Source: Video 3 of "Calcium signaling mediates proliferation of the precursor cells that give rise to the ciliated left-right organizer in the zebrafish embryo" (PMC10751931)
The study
The authors made a zebrafish line, Tg(act2b:GCaMP6f), that expresses a fast calcium sensor in all cells. They use it to film calcium in live embryos, mainly in dorsal forerunner cells, and test drugs that block the SERCA calcium pump.

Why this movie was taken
It is one of three checks of the new line in other tissues, with no drug treatment mentioned. Single-panel confocal imaging; GCaMP6f fluorescence rises with calcium and is shown with the FIJI 16-colors lookup table (here dark blue is low, then green, red and near-white for high). Which tissue is filmed is unsure: the file number points to Movie S3 (a neuromast of the lateral line), but the frames look more like Movie S1 (an optical section through the beating heart); Movie S2 (olfactory pit) is not excluded. Do not rely on structure names. 34 frames; no clock, frame interval, age or scale bar is given.

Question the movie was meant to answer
Does the sensor signal change over time in this tissue, and if so where and how?

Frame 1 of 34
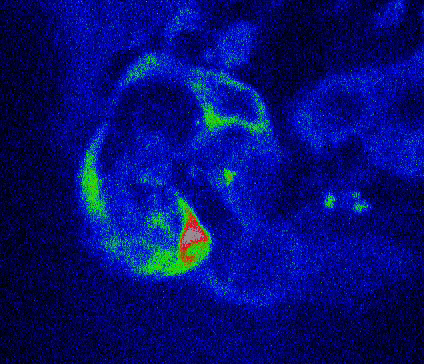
Every cell in this embryo should carry GCaMP6f, which brightens when calcium binds it, so the section reports calcium without singling out a cell type. The tissue is probably a small sense organ in the skin, most likely the neuromast named in the third legend, rather than the heart: this paper's first movie shows an unmistakable beating heart and looks different. Bright cells form an incomplete rim around dimmer, packed, rounded cells, several with a still dimmer centre that is probably the nucleus. In other work a neuromast has hair cells in the middle, support cells around and beneath them, and an outer ring of mantle cells (PMC6363392, PMC12190914). The olfactory pit is not excluded, and I cannot assign cell types here.

Cells generally keep cytosolic calcium very low. Channels let it in from outside or from the endoplasmic reticulum, and SERCA and membrane pumps clear it again. The untreated movie asks which cells show such rises, and whether these stay in one cell or pass to neighbours.

The sensor signal is uneven now. A wedge-shaped cell or small group in the rim is by far the brightest. The crescent along the outer flank, and a cell with a dim centre across the organ from the wedge (the ringed cell), are intermediate. A large round cell just outside the wedge is near background. High calcium, more sensor or thicker cytoplasm could each explain the wedge, so only a change over time can show calcium activity.

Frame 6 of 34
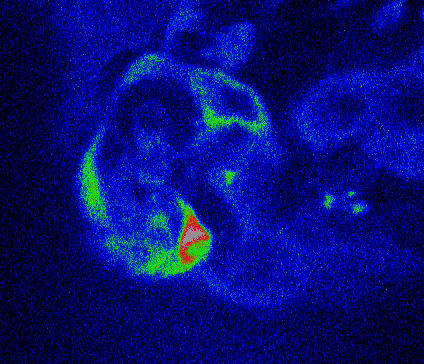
The cells hold a resting state over these six frames, with no calcium transient in any of them. The wedge keeps its outline and near-saturating core, and the crescent and the ringed cell opposite keep their intermediate signal, varying no more than frame-to-frame noise. The round cell outside the wedge stays close to background. Nothing spreads from the wedge into its neighbours, so there is no sign of a calcium wave passing between cells.

The tissue also keeps its position and focus, so this stretch serves as a baseline for each cell. Such stillness fits a sense organ in the skin, whose cells need not contract when calcium rises. Hair cells can raise calcium when their bundles are deflected (PMC7612129), but nothing here shows whether the organ is being stimulated.

The wedge's constancy fits a locally higher sensor level, thicker cytoplasm or sustained high calcium. A brief calcium pulse would fit only if the frames are very closely spaced, and the frame interval is unknown.

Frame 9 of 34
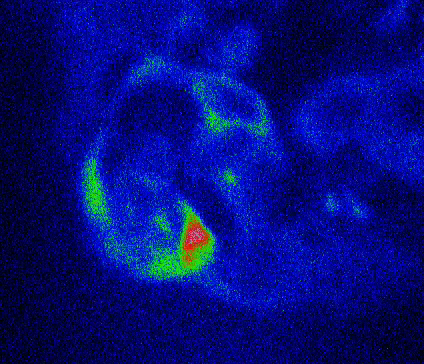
The tissue most likely moved as a whole, or slipped partly out of the focal plane, rather than lowering its calcium. It holds steady through frame 8. Then, in a single step at frame 9, the rim, the ringed cell opposite the wedge and the small bright spots outside the organ all become dimmer and less sharp, while the organ shifts sideways by about one to two percent of its width. Pumps clearing calcium after a transient would lower the signal in the active cells, but would not blur their edges or dim unconnected structures at the same moment.

The wedge loses most of its near-saturated core but remains the brightest region, so a small calcium fall there could be hidden within the shared dimming. The organ keeps about the same size, so no cell has clearly contracted or swollen. A muscle twitch beneath the skin, stage drift or a focus adjustment could each cause this. A return to the earlier sharpness and position would favour a brief movement.

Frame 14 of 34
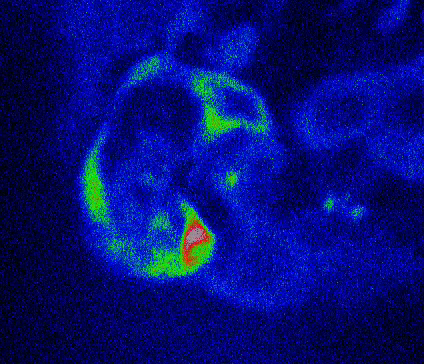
The tissue moves further out of focus and then recovers, and by frame 14 the first calcium rise has probably begun on top of that recovery. The ringed cell opposite the wedge blurs until its dim centre is lost at frames 11 and 12, reappears at 13 and is crisp by 14. The crescent, the wedge and the small spots outside fade and recover on the same schedule. A calcium wave would reach cells in sequence and leave their edges sharp.

Focus largely returns, but the organ stays displaced sideways by the same small amount as at frame 9. That fits a lasting shift of the fish or the stage with a temporary excursion in depth; refocusing by the operator would look the same.

The wedge regains its near-saturated core as focus returns, so its earlier dimming needs no fall in calcium. The ringed cell and, more weakly, the crescent are already above their opening level at 14, although the spots outside are not yet fully sharp. Refocusing alone should not overshoot, so calcium is probably starting to rise in these cells, though a slightly different plane could contribute.

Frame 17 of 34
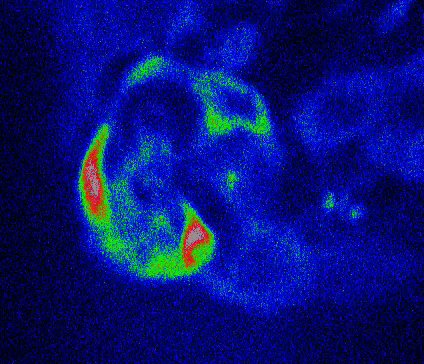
Two parts of the rim raise calcium one after the other. The ringed cell opposite the wedge leads, peaking at frame 15 and falling through 16 and 17. The short cap of rim beside it follows the same rise and peaks a frame later, so the two are probably one cell cut twice or a coupled pair.

The crescent on the outer flank then takes over. It strengthens slightly at 15 and climbs steeply through 16 and 17, with patches near saturation, while keeping its outline. The stretch of rim between crescent and wedge follows more weakly at 17, as expected if calcium, or a messenger that releases it, spreads along a cell or into the next one. Entry or release probably now outpaces the pumps, though the source is not visible. The wedge barely changes and the round cell outside it stays near its opening level, so a shared focus change explains this poorly.

Rises passing from cell to cell are known elsewhere: in neonatal mouse cochlea, support-cell transients can spread to a few neighbours, probably through gap junctions (PMC8455828). Here the gap between the ringed cell and the crescent could equally be two independent events.

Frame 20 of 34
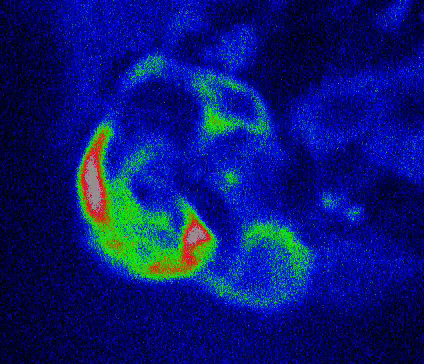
Calcium now occupies more of the rim. The crescent changes little through 18 and 19, then strengthens again at 20, when its near-saturated stretch lengthens. The stretch between crescent and wedge had already risen at 18, after the crescent, and climbs further at 20 together with the paler cell area just inside it. The wedge core barely changes. Entry or release probably still outpaces clearance along this flank.

The round cell just outside the wedge joins for the first time. Its outline emerges from background at 18 and 19, then brightens sharply at 20 around a dim centre that is probably its nucleus. Over the same frames the ringed cell opposite the wedge returns to about its opening level by 19, its pumps having cleared the first transient, and lifts only slightly at 20. These are different cells, one clearing calcium while the other begins to load.

The small spots outside dim and blur slightly at 20, so a little movement coincides with the shared step. It cannot explain brightening of the flank and the round cell. Their joint step could mean one signal reaching both, or chance.

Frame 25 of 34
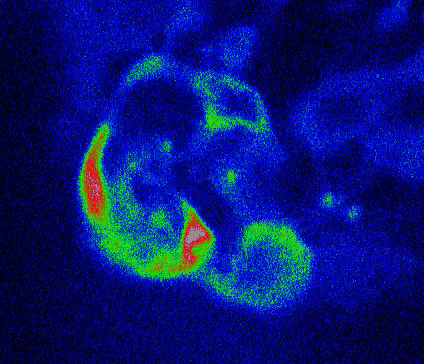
The ringed cell opposite the wedge fires its second and largest calcium transient. It and the neighbouring cap of rim jump together at frame 21 and peak at 22. They then fade through 24 and are near their opening level at 25. Fast entry or release followed by slower clearance, probably by SERCA and membrane pumps, would give this shape. The small spots outside do not brighten with it, so refocusing is a poor explanation. The cell's dim centre brightens at the peak too, as calcium reaching the nuclear region or glow from cytoplasm above and below would do, so its apparent narrowing is not evidence of contraction.

The crescent stays near saturation through 24 and weakens only at 25, while the stretch toward the wedge fades gradually. The round cell outside the wedge partly clears its calcium from 21 to 23, staying above its starting level, then rises to a higher peak at 25.

A small spot among the dim inner cells also lights up at 24 and 25, so activity is not confined to the rim. It may be part of a single cell, but its type is unknown. These cells fire at different times and for different lengths, which fits separate calcium control in each more than one wave through the organ.

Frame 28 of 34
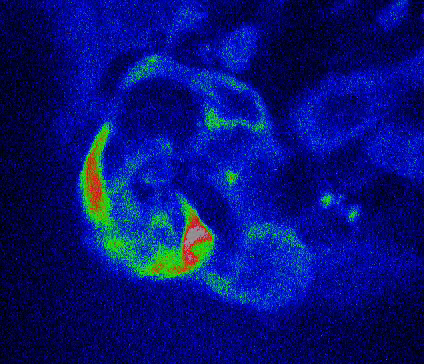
The round cell outside the wedge is clearing the calcium that peaked at frame 25. Its signal falls most between 25 and 27, then more slowly, leaving a faint outline by 28 with little change in shape. SERCA and membrane pumps probably do this. The small spots outside dim and blur briefly at 26, so slight defocus contributes there. Yet they are sharp again by 28 while the round cell keeps fading, so refocusing cannot explain the whole fall.

The ringed cell opposite the wedge settles just below its opening level from 26 on and stays there, its second transient over. The small inner spot goes dark at 26 and only a faint trace returns by 28, so its rise was also brief.

The crescent declines only slightly, losing its last near-saturated patches, and the wedge core and adjoining rim stay high. Clearance therefore looks slower in the crescent, or entry continues there. The round cell has now peaked at 20 and again at 25, while the ringed cell peaked at 15 and 22. Two peaks per cell at different intervals do not establish a rhythm, and the cells do not share one.

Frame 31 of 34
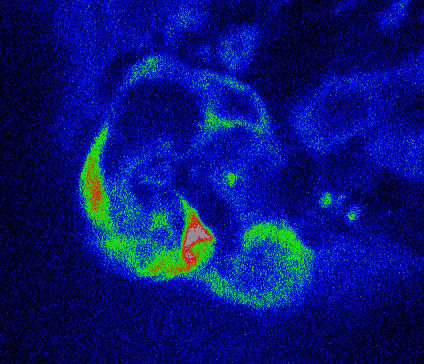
The round cell outside the wedge enters another calcium rise while the crescent keeps clearing its own. The round cell's signal climbs at every step from 28 to 31, first and most strongly along the arc facing the small spots outside, and on the opposite side only at 31. That could be calcium spreading through the cell from a starting site, but thicker cytoplasm or more sensor in the first arc would also make it show earlier. The spots outside hold their place and sharpness and the cell keeps its size, so this is the movie's cleanest evidence of a calcium change, with little room for movement.

The crescent loses most of its high-signal stretch over the same frames, as pumps slowly outpace entry or release there. The ringed cell opposite the wedge stays quiet. The cells are therefore independent enough for one to load, one to clear and one to rest at the same time. Repeated rises in one cell could come from cycles of store release and SERCA refilling, but nothing in the movie identifies the source. The wedge stays high.

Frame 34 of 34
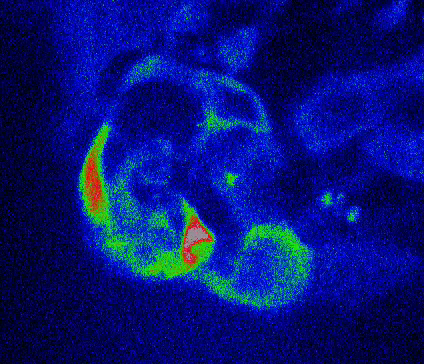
The round cell's calcium tops out at frame 32 and starts to clear, while the crescent turns from clearing to a new rise. The round cell fades modestly through 33 and 34, as expected once pumps outpace entry or release. The crescent's high-signal stretch widens and lengthens over 33 and 34, while the rim beside the wedge drifts slightly lower. The small spots outside stay steady and sharp, so a shared focus change explains these opposite trends poorly. The ringed cell opposite the wedge remains quiet.

The round cell peaks just before the crescent rises here, but the two brightened together at frame 20, and the crescent kept falling after the round cell's peak at 25. No fixed order links them, so passage of a signal from one to the other is unproven. The round cell's latest peak comes about seven frames after its high near 25, against five frames before that, so its repeats are irregular.

The sensor signal therefore changes cell by cell and out of step. That fits spontaneous transients in a still sense organ, probably the neuromast. The wedge's persistent near-saturation could hide smaller calcium changes there.

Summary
The cells of this organ raise and clear calcium individually, at different times and for different lengths, probably by entry or store release followed by SERCA and membrane pumps. The tissue is most likely the neuromast of the third legend: the paper's first movie is a plain beating heart, whereas here packed cells with dim, probably nuclear, centres hold their shape. The olfactory pit is not excluded. Through frame 8 all cells are quiet. From 9 to 13 the tissue shifts and defocuses; focus returns, but the small sideways shift remains.

The ringed cell opposite the wedge, with its cap of rim, rises from 14, peaks at 15 to 16 and again, higher, at 22, then stays quiet. The crescent on the outer flank climbs from 16, is near saturation in places from 17 to 24, weakens from 25 and rises again at 33 and 34, without returning to its opening level. The round cell outside the wedge is silent until about 18, then peaks at 20, 25 and 32. A small spot among the inner cells lights up at 24 and 25. The wedge stays near-saturated except during the blur.

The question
Yes, the sensor signal changes over time, in some cells and not others. The round cell gives the cleanest case: from 28 to 32 it brightens without changing size, while the spots outside stay steady and sharp. The ringed cell adds a fast rise and slower fall from 21 to 25. At 16 to 18 the rise moves along the rim from the crescent toward the wedge, the best sign of spread; elsewhere no fixed order links the cells. Frames 9 to 13 are mainly movement. Cell types and true timing stay unresolved, because no label, scale or frame interval is given.

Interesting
1. Neighbouring cells are active out of step: at 28 to 31 one loads, one clears and one rests. This is fairly certain. Mouse inner-ear support cells have spontaneous transients during early postnatal development (PMC8455828), so a similar role for the rim cells is plausible but unproven. A mantle- or support-cell reporter in the same fish would identify them.

2. A quiet opening precedes repeated activity, and the first rises follow directly on the displacement at 9 to 13. Mechanical stimulation could have triggered them, or the timing may be chance. My confidence is low. Deflecting the organ with a controlled fluid jet at a known frame rate, and blocking ATP receptors or gap junctions, would separate triggered, coupled and independent firing.

3. The wedge stays bright while its neighbours cycle. It could hold sustained calcium, or simply contain more sensor or thicker cytoplasm. Its persistence is clear, its meaning is not. Ratioing GCaMP6f to a co-expressed red protein, at lower gain, would help decide.

